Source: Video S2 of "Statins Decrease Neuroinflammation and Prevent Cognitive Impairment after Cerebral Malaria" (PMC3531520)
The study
The authors infect C57BL/6 mice with Plasmodium berghei ANKA, a model of cerebral malaria, give some of them the statin lovastatin, and examine brain microvessels, inflammation and later memory. Control mice receive the same number of uninfected red blood cells (RBC).

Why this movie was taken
It is the uninfected, lovastatin-treated control (label in frame: RBC+LOVA; 20 mg/kg by mouth), one of four movies covering uninfected or infected mice given vehicle or lovastatin. It is intravital epifluorescence microscopy of a venule on the brain surface (pial circulation), seen through a cranial window in an anaesthetised, ventilated mouse, on day 6, about 1 h after the drug. Red is rhodamine 6G, injected intravenously to label circulating leukocytes. Single panel. According to the methods, venules 30–100 µm wide were observed for 30 s; the matching still images are at 200× total magnification. No clock or scale bar is visible in the frames supplied; frame interval and playback speed are not stated.

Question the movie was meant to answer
How do labelled leukocytes behave in relation to the venule wall in an uninfected mouse given lovastatin?

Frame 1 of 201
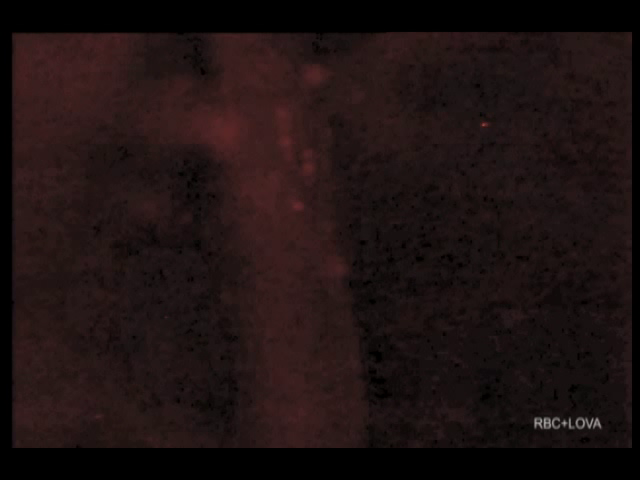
A venule on the brain surface is draining blood from the cortex, and a side branch appears to join it near the upper end of the segment in view. Its endothelium forms part of the blood–brain barrier and, when uninflamed, is known to display few adhesion molecules, so most leukocytes should be swept past by the flow. In inflamed venules, selectins slow leukocytes into rolling, and endothelial ICAM-1 and VCAM-1 then hold them through their integrins. Rhodamine 6G accumulates in mitochondria, so it marks leukocytes (and, more weakly, platelets), while mature red cells, which lack mitochondria, stay unlabelled. Lovastatin blocks HMG-CoA reductase and, in other settings, lowers endothelial adhesiveness; this uninfected mouse tests what the wall does with the drug but without malaria.

At the start, the wall carries no continuous lining of leukocytes. Only a handful of labelled spots are visible, mostly in the upper segment, with one further along close to the wall. Several lie in short rows along the vessel axis, which could be separate cells or one moving cell captured repeatedly by frame blending. The blurred signal at the branch mouth is probably out-of-focus cells or labelled blood. A single frame cannot separate flowing, rolling and attached cells; a cell that stays put in later frames would indicate adhesion.

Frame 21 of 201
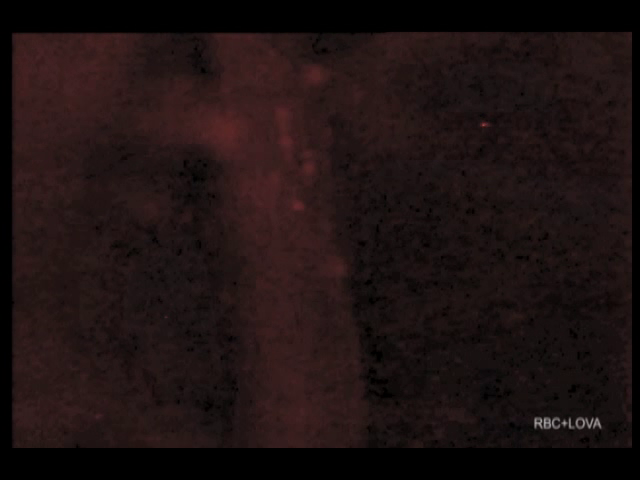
The venule shows the same few labelled leukocytes, and their behaviour cannot yet be read. The short row in the upper segment, the pair beside it, the single cell just downstream and the fainter one at the vessel edge are all in their first positions, but these frames hold one and the same picture of the tissue, so no time has passed for a cell to roll, detach or be carried away. Whether each row is several cells or one moving cell caught repeatedly therefore stays open.

Spots that seem to lie within the lumen are probably on the wall facing the objective or the one beneath it. If they prove to be attached, steady attachment under flow would usually need integrins bound to ICAM-1 or VCAM-1, so this uninflamed wall would have to retain a little adhesiveness, perhaps partly from the surgery or illumination. Flow itself is not shown; fast cells may be too dim or blurred to resolve.

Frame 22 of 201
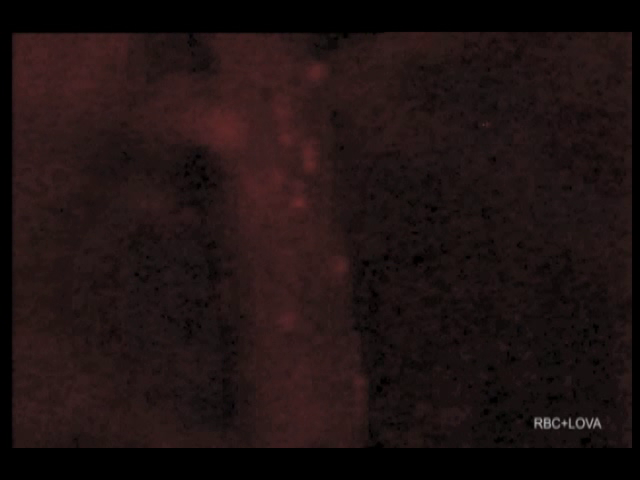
The leukocytes keep their places on the venule in a newly taken picture, the first real sign that they are attached. The single cell below the upper row, the one at the vessel edge and the cell near the top shift slightly and together toward the upper end, which fits tissue movement rather than rolling; their spacing does not change. The upper row and the pair also persist, so each is better read as stationary cells than as one moving cell caught repeatedly. The pair now looks brighter and more elongated, but this one step cannot show whether another cell has joined it.

Two more labelled spots appear further along, one over the lumen and one on the same edge as the wall cell. They may be passing leukocytes, slow or newly captured cells touching the endothelium, or resident cells that focus had hidden. No earlier spot can be matched to them, so neither speed nor direction can be read, and capture is not shown.

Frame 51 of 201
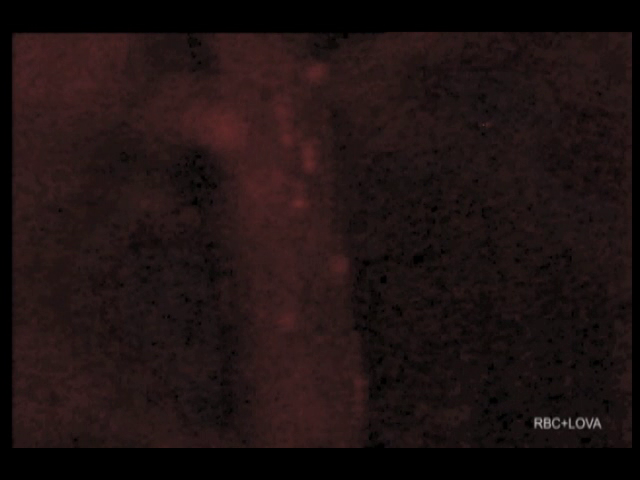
The venule wall gives no new information over these frames: the upper row, the elongated pair, the single cell just below them, the cell at the vessel edge and the two recently seen spots further along are all where they were, but the same picture is being held throughout. Their immobility therefore cannot separate integrin-mediated arrest from selectin-mediated rolling, and it cannot show whether the two newer spots are resident, newly arrested or merely passing.

What stands so far is one real comparison, in which the older cells kept their spacing while the tissue shifted. Slow crawling, which covers roughly 10 to 35 µm per minute in other vessels (PMC5742122), would be hard to notice in so few pictures, and some spots might instead be labelled perivascular or endothelial cells. Recruitment can be neither seen nor excluded here.

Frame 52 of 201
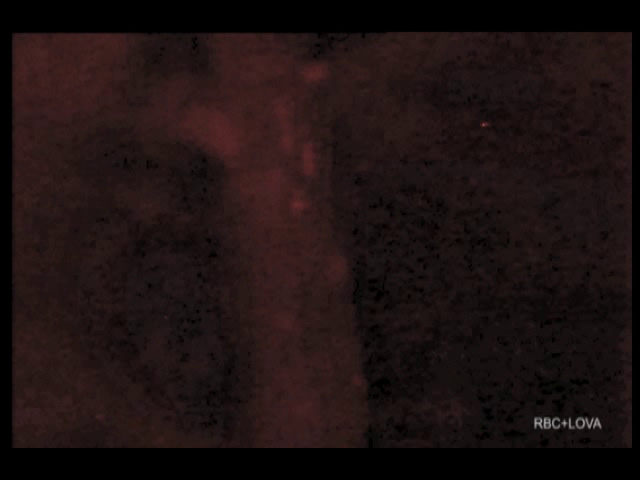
The leukocytes hold to the venule wall in a second newly taken picture: the cell near the top, the upper row, the elongated pair and the single cell just below them keep their places within a small shared shift. The row and pair look more smeared along the vessel axis, but neither has advanced as a rolling cell would, so arrest remains the simplest reading.

The two spots further along are also still there, fainter but within the same small shift. That argues against passing leukocytes, which would have been carried on between pictures, and favours cells held by the wall for at least this long; whether they were captured recently or had been hidden before is still open.

The wall cell at the vessel edge dims without moving. Because the background texture changes across the whole field in the same step, a change of focus is more likely than detachment. No capture or release is shown.

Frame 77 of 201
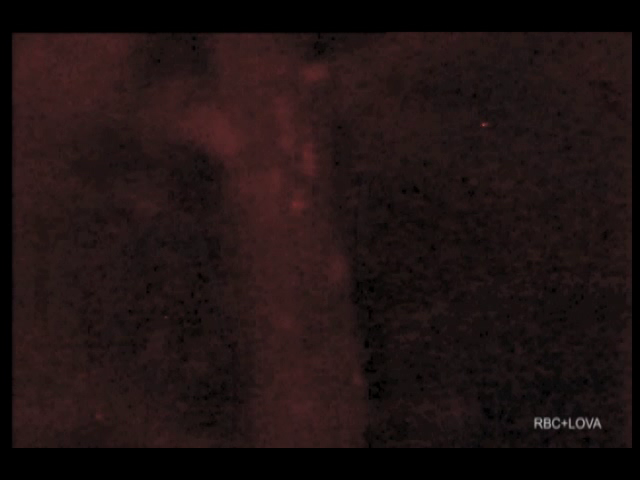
The venule wall shows the same small set of labelled leukocytes, with no new evidence about how firmly they are held. The cell near the top, the upper row, the neighbouring pair, the single cell just below them and the dim cell at the vessel edge are unchanged, but the picture of the tissue is held over these frames and only its compressed texture is redrawn. Neither capture, rolling nor release could have been seen, and the cells' persistence here says nothing about integrin bonds or the flow they resist.

The two fainter spots further along remain visible above the labelled blood, the one at the edge more clearly than the one over the lumen.

The case for attachment therefore still rests on the two earlier changes of picture, in which these cells kept their spacing. Brief contacts by fast cells would be missed, and lovastatin's contribution cannot be judged from this vessel alone.

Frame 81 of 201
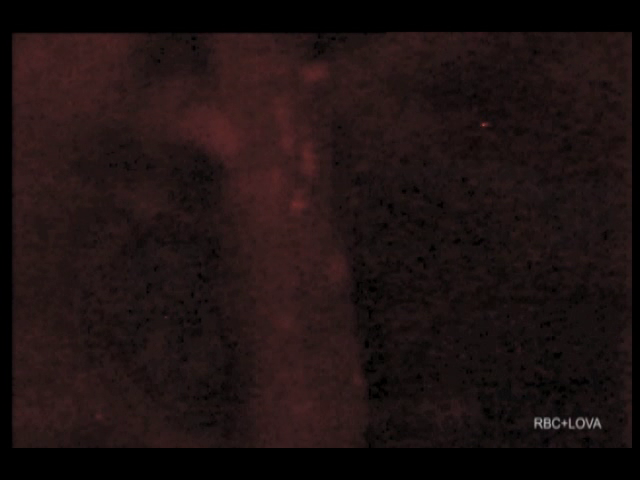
The venule and its sparse leukocytes do not visibly change, and this short interval adds no evidence for or against attachment, because the same picture is still being held. The cell near the top, the upper row, the neighbouring pair, the single cell just below them, the cell at the vessel edge and the two faint spots further along are all in their earlier places.

One small bright spot out in the tissue, away from this venule, is equally motionless. It could be a cell in another vessel or a fixed speck, a reminder that immobility alone does not prove adhesion to endothelium. Blood movement has not been resolved either, so the force these cells resist is unknown.

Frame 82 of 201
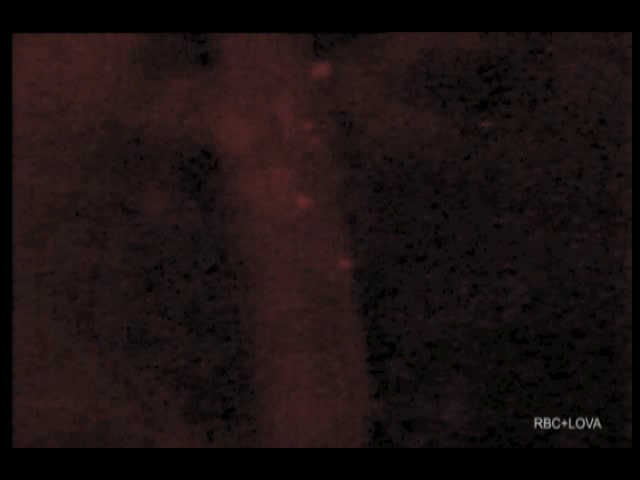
The venule's set of labelled cells changes in this step, the clearest change so far. Three leukocytes remain: the cell near the top, the single cell below the upper row and the cell at the vessel edge, which is now much more distinct. They shift together with the vessel and keep their spacing, so the tissue has moved; rolling cells would travel independently.

The elongated pair, present in all three earlier pictures, is gone from its place even allowing for the shift. Two small spots, similarly spaced, lie about a fifth of a vessel width nearer the branch. The pair may have moved along the wall, or detached while other cells or platelets came into view; the step is a single jump, so neither is established. The two spots further along have also gone, so those cells were either held only briefly or lost from focus. The upper row fades to a soft streak in place, which fits defocus of that part of the wall while the edge comes into focus.

The bright speck out in the tissue did not share the shift, so it is more likely a camera or optical artefact.

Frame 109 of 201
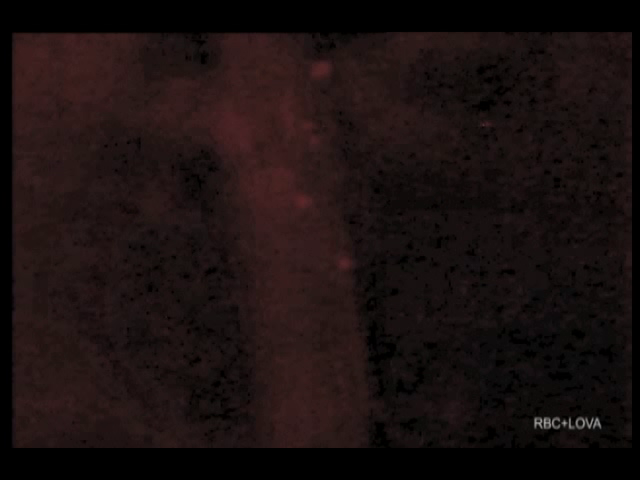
The venule wall shows the same few leukocytes as at the last change, and these frames add no test of how they are held. The cell near the top, the single cell below the branch level, the cell at the vessel edge and the two small spots nearer the branch are unchanged, but one picture is held throughout, so neither attachment nor rolling is favoured here. The top cell lies at or just outside the margin of the labelled blood, so it might be perivascular.

The two small spots could be leukocytes slightly out of focus or, given their size and weak label, platelets on the wall. Whether they are the former pair displaced along the wall, or different cells, needs a fresh picture to test.

Few cells on the wall is as expected of endothelium that is not strongly activated: in other work, uninfected pial venules carry far fewer adherent leukocytes than P. berghei-infected ones (PMC3118350).

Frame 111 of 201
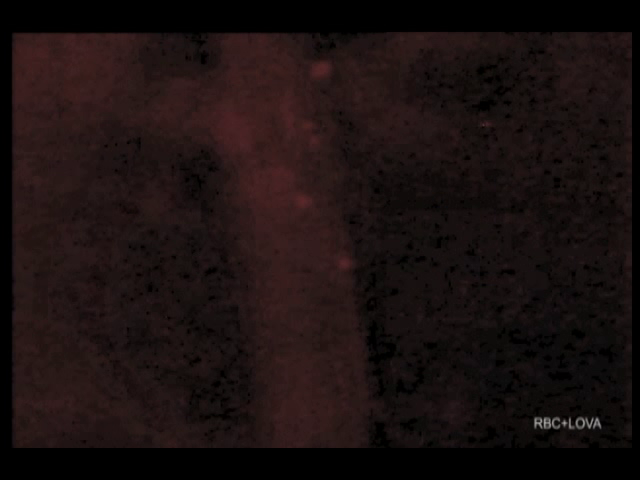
The venule wall and its few labelled cells do not change over these two frames. The cell near the top, the two faint spots near the branch, the single cell below them and the cell at the vessel edge all keep their places, but this is still the same held picture, so it is neither evidence for arrest nor against slow rolling. Whether the two faint spots are attached leukocytes or platelets still needs a fresh picture of the wall.

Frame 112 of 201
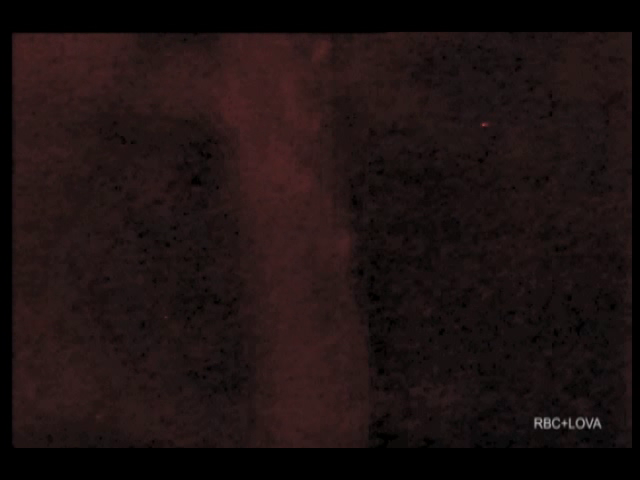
The brain surface appears to have moved, carrying the venule and its attached leukocytes together. The cell near the top, the single cell below the branch and the cell at the vessel edge each reappear as a faint, blurred patch shifted by nearly the same distance along the vessel, toward its upper end. The lower margin of the branch mouth shifts the same way. Rolling would not displace three separate cells and the branch equally, so this is probably movement with breathing or the pulse that also takes the wall partly out of focus. Their dimming is therefore better explained by defocus than by detachment.

The two small spots near the branch are no longer separate, but a faint patch lies about where the shared shift would put them. This redraw thus weakly favours attached objects over image remnants. The bright speck in the tissue stays fixed, supporting a camera or optical artefact. No capture or release is shown.

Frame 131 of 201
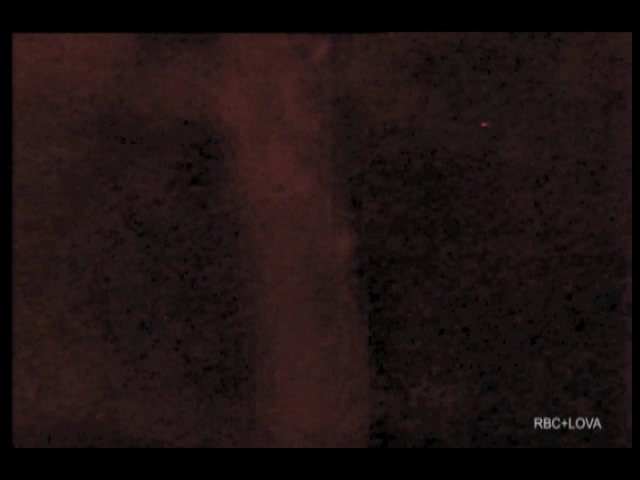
The venule keeps its few labelled cells as soft, faint patches: the cell near the top, the cell at the vessel edge and, as a weak brightening within the labelled blood, the single cell below the branch. One blurred picture is held through these frames, so nothing could have rolled, arrived or left, and their persistence is not evidence of attachment. The two small spots near the branch cannot be separated in this state.

For the same reason, the failure of the tissue to move back says nothing about whether the last shift came from breathing, the pulse or slow drift. Passing leukocytes would also be hard to detect in so blurred a picture.

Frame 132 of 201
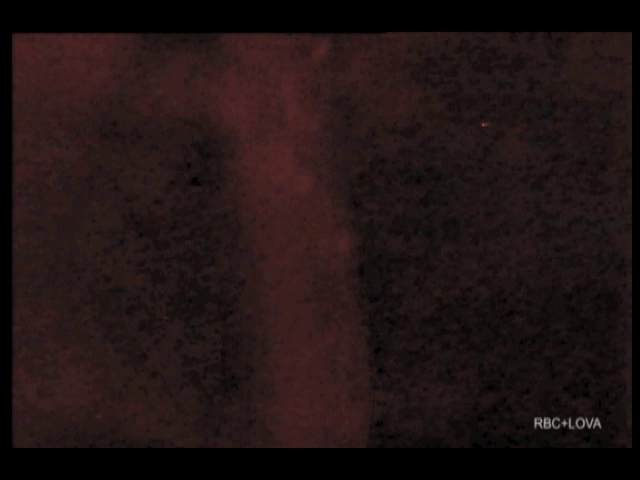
The three labelled cells at the venule have not moved, but this step does not test their attachment. The cell near the top, the one at the vessel edge and the single cell below the branch lie in the same places, and the whole field brightens slightly, labelled blood and tissue alike, while the outline of the tissue stays the same. This looks like the same blurred picture drawn again, not a new one, so the cells' persistence and the tissue's failure to shift back carry no new weight.

The two small spots near the branch remain unresolved. The upper lumen margin looks more indented, but one blurred step cannot establish constriction. No capture, rolling or release is visible.

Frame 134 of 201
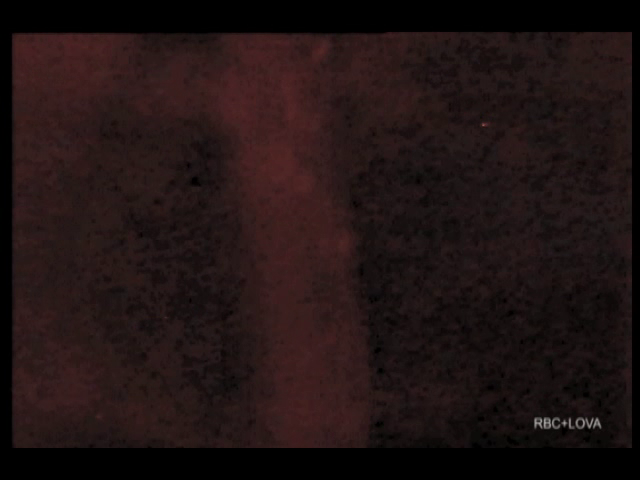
The venule and its few labelled cells do not change over these two frames. The cell near the top, the single cell below the branch and the cell at the vessel edge stay in place, but the same blurred picture is being held, so this neither supports arrest nor excludes slow rolling.

The upper lumen margin keeps the indented outline I noted last time, and for the same reason that cannot test constriction; blur at the edge of the labelled blood remains the simpler explanation. The two small spots near the branch are still unresolved.

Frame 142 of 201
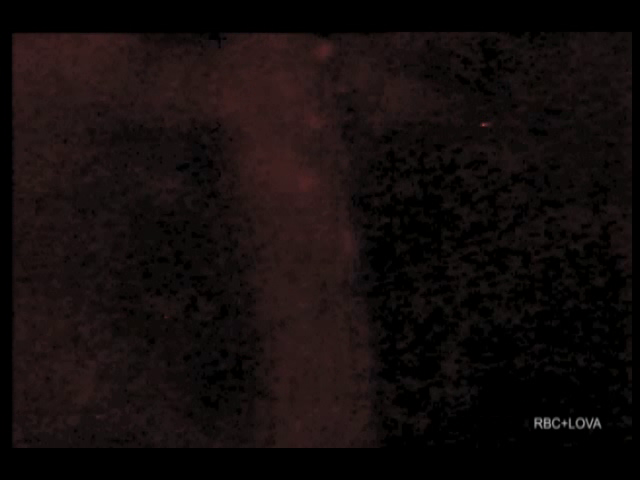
The same few labelled cells remain at the venule wall, and the top cell and the single cell below the branch come back into clearer view. These two and the fainter cell at the vessel edge shift only slightly sideways, roughly with the vessel margin, so tissue movement explains this better than rolling. Their return at nearly the same sites supports continued attachment, probably through integrins, and indicates that blur, not detachment, had weakened their signal.

A small spot is now distinct near the branch level, close to where the faint pair was last seen. It may be one of those cells or platelets returning to focus; a new arrival cannot be excluded, but no approach along the wall is seen.

The upper margin no longer looks indented, so constriction, which I had raised, is now unlikely. Labelled blood and surrounding tissue dim together, suggesting an illumination, focus or compression change rather than loss of blood from the venule.

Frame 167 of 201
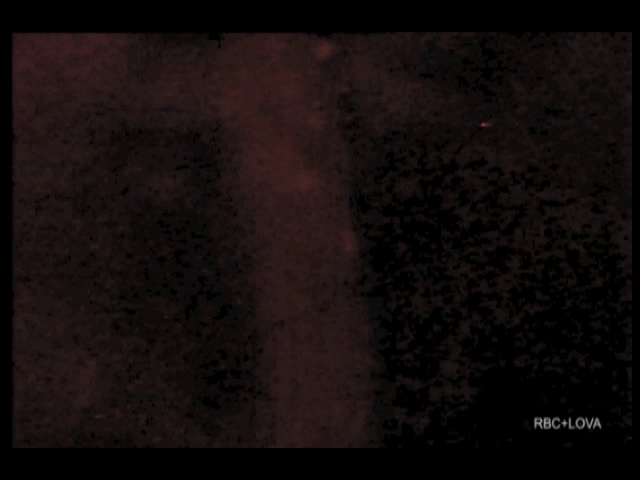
The venule wall shows the same sparse set of labelled cells, and these frames add no test of their attachment. The cell near the top, the single cell below the branch, the cell at the vessel edge and the small spot near the branch all hold their places, but one picture is held while only its compressed texture is redrawn, so the cells are not being imaged anew.

The small differences in sharpness follow those redraws: the edge cell becomes more distinct, then the spot near the branch and the single cell soften in place. They therefore say nothing about focus, capture or detachment, and the spot's fading should not be read as a departure.

The top cell could still be perivascular, and contacts shorter than the gap between pictures remain unseen.

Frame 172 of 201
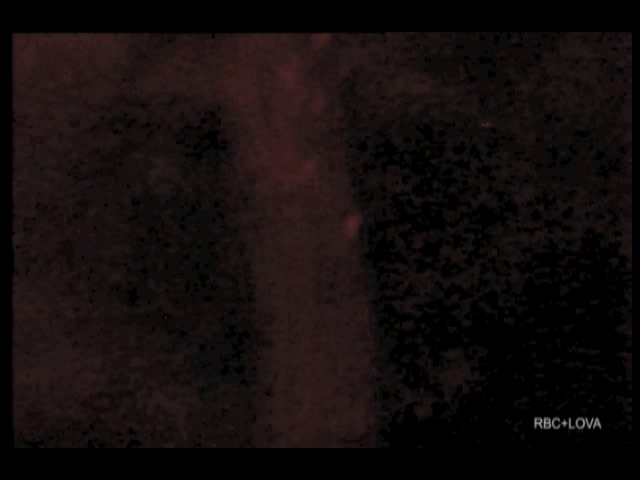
The venule and its attached cells move together toward the vessel's upper end, so the brain surface has probably shifted again, and no labelled cell moves clearly on its own. The single cell below the branch, the cell at the vessel edge and the spot near the branch are displaced by similar amounts, keeping their spacing to within less than a cell's width. The branch's lower margin moves the same way, and the top cell is carried to the limit of the view. The bright speck in the tissue stays fixed, as an optical or camera artefact would.

The edge cell is now brighter and more compact while the single cell stays soft, which fits that part of the wall coming into focus better than new capture. The spot near the branch reappears where the shared shift predicts, which supports an attached leukocyte or platelets. A soft patch also lies where the upper part of the early row would now be, so that part may have been out of focus, not lost.

This second shift in the same direction favours slow or stepwise drift, though breathing is not excluded. No arrival or release is visible.

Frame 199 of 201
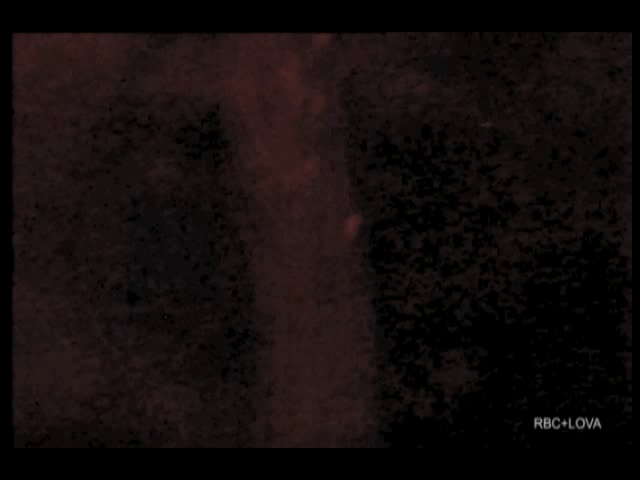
The venule wall ends the recording with a few labelled cells apparently attached. The sharp cell at the vessel edge, the top cell, the spot near the branch and the soft single cell below it keep their places in these frames, but one picture is held to the end, so neither their persistence nor the tissue's failure to shift back is new evidence.

The support for attachment comes from the changes of picture across the movie: the top, single and edge cells were found each time at nearly the same spacing while the tissue shifted. Turnover is also possible, since the early pair was lost and two spots further along came and went between pictures, whether by detachment, movement or focus.

No lasting build-up of labelled cells is seen, as expected of endothelium without infection, although fast contacts could have been missed. Integrin-mediated arrest remains my inference, since neither adhesion molecules nor blood flow were resolved, and lovastatin's contribution needs the vehicle control.

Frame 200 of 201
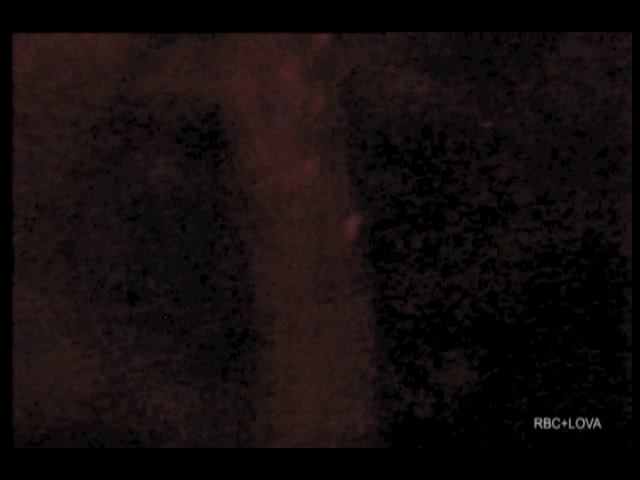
The venule and its few attached cells do not change in this single-frame step. The cell at the vessel edge, the top cell, the spot near the branch and the soft single cell below it all keep their places in what is still the same held picture, and no leukocyte is seen arriving, rolling or leaving.

This step therefore neither strengthens nor weakens the case for stable, probably integrin-mediated attachment of a few cells, which rests on their constant spacing across the earlier changes of picture. It also cannot separate drift from breathing.

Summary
Endothelium of an uninflamed brain venule is known to display few adhesion molecules, so most leukocytes should be swept past, while inflamed endothelium slows them through selectins and arrests them through integrins. Here the venule wall holds only a few rhodamine-labelled cells. Times are frame numbers, as no clock is shown. The movie contains only seven different pictures, beginning at frames 1, 22, 52, 82, 112, 142 and 172 and each held until the next, so cell behaviour can be judged only at those changes. In the first three, a short row, a neighbouring pair, the top cell, a single cell below the row and one at the vessel edge keep their places; two further spots appear at 22, hold at 52 and are gone at 82. At 82 the row fades and the pair is lost from its site; two faint spots lie nearer the branch, and at least one is found again at 142 and 172. The brain surface shifts at 112 and 172, carrying the cells along. Across all seven pictures the top, single and edge cells keep nearly constant spacing, so they probably stay attached, presumably through integrins. No rolling, crawling, capture or release can be followed, and blood flow is not resolved.

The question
In this uninfected, lovastatin-treated mouse, a few labelled cells appear to stay attached to the venule wall, with no lasting build-up. The movie answers partly. The best evidence for attachment is that three cells hold their spacing to within less than a cell's width across six changes of picture (22, 52, 82, 112, 142, 172) while the tissue moves. With so few pictures, rolling cannot be excluded, and the 30 s without movement commonly used to define adhesion (PMC2596102) cannot be checked. Adhesion is inferred, because some cells may be perivascular and the flow they resist is unseen. The companion movie of an uninfected, vehicle-treated mouse also shows few labelled cells on the wall, whereas the infected, vehicle-treated venule is lined with dozens. One vessel per group, imaged at different brightness, cannot show a lovastatin effect; in another study, the same dose left leukocyte–endothelium interactions in brain venules of uninfected mice unchanged (PMC11118176).

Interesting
First, the attached cells lie mostly in the half of the venule opposite the side branch, and several near the junction. Flow disturbed by the joining branch could favour adhesion there. Confidence is low with so few cells; mapping adhesion and bead-tracked flow at many junctions would test it.

Second, the pair seen in three pictures up to frame 81 is replaced at 82 by two similarly spaced, fainter spots about a fifth of a vessel width nearer the branch, while the three attached cells keep their spacing. The pair may have moved along the wall, or detached while other cells or platelets became visible. In the same step the two spots further along, held through two pictures, disappear. Both could reflect brief attachment on a weakly adhesive wall, or a change of focus. Confidence is low, since each is a single jump; faster imaging with leukocyte and platelet antibodies would decide.

Third, the top cell lies at or outside the labelled blood's margin yet stays fixed relative to the wall cells. It could be a perivascular macrophage or a leukocyte outside the lumen. Confidence is moderate for its position and low for identity; two-photon imaging with plasma dextran and CD31 and CD206 labels would test this.

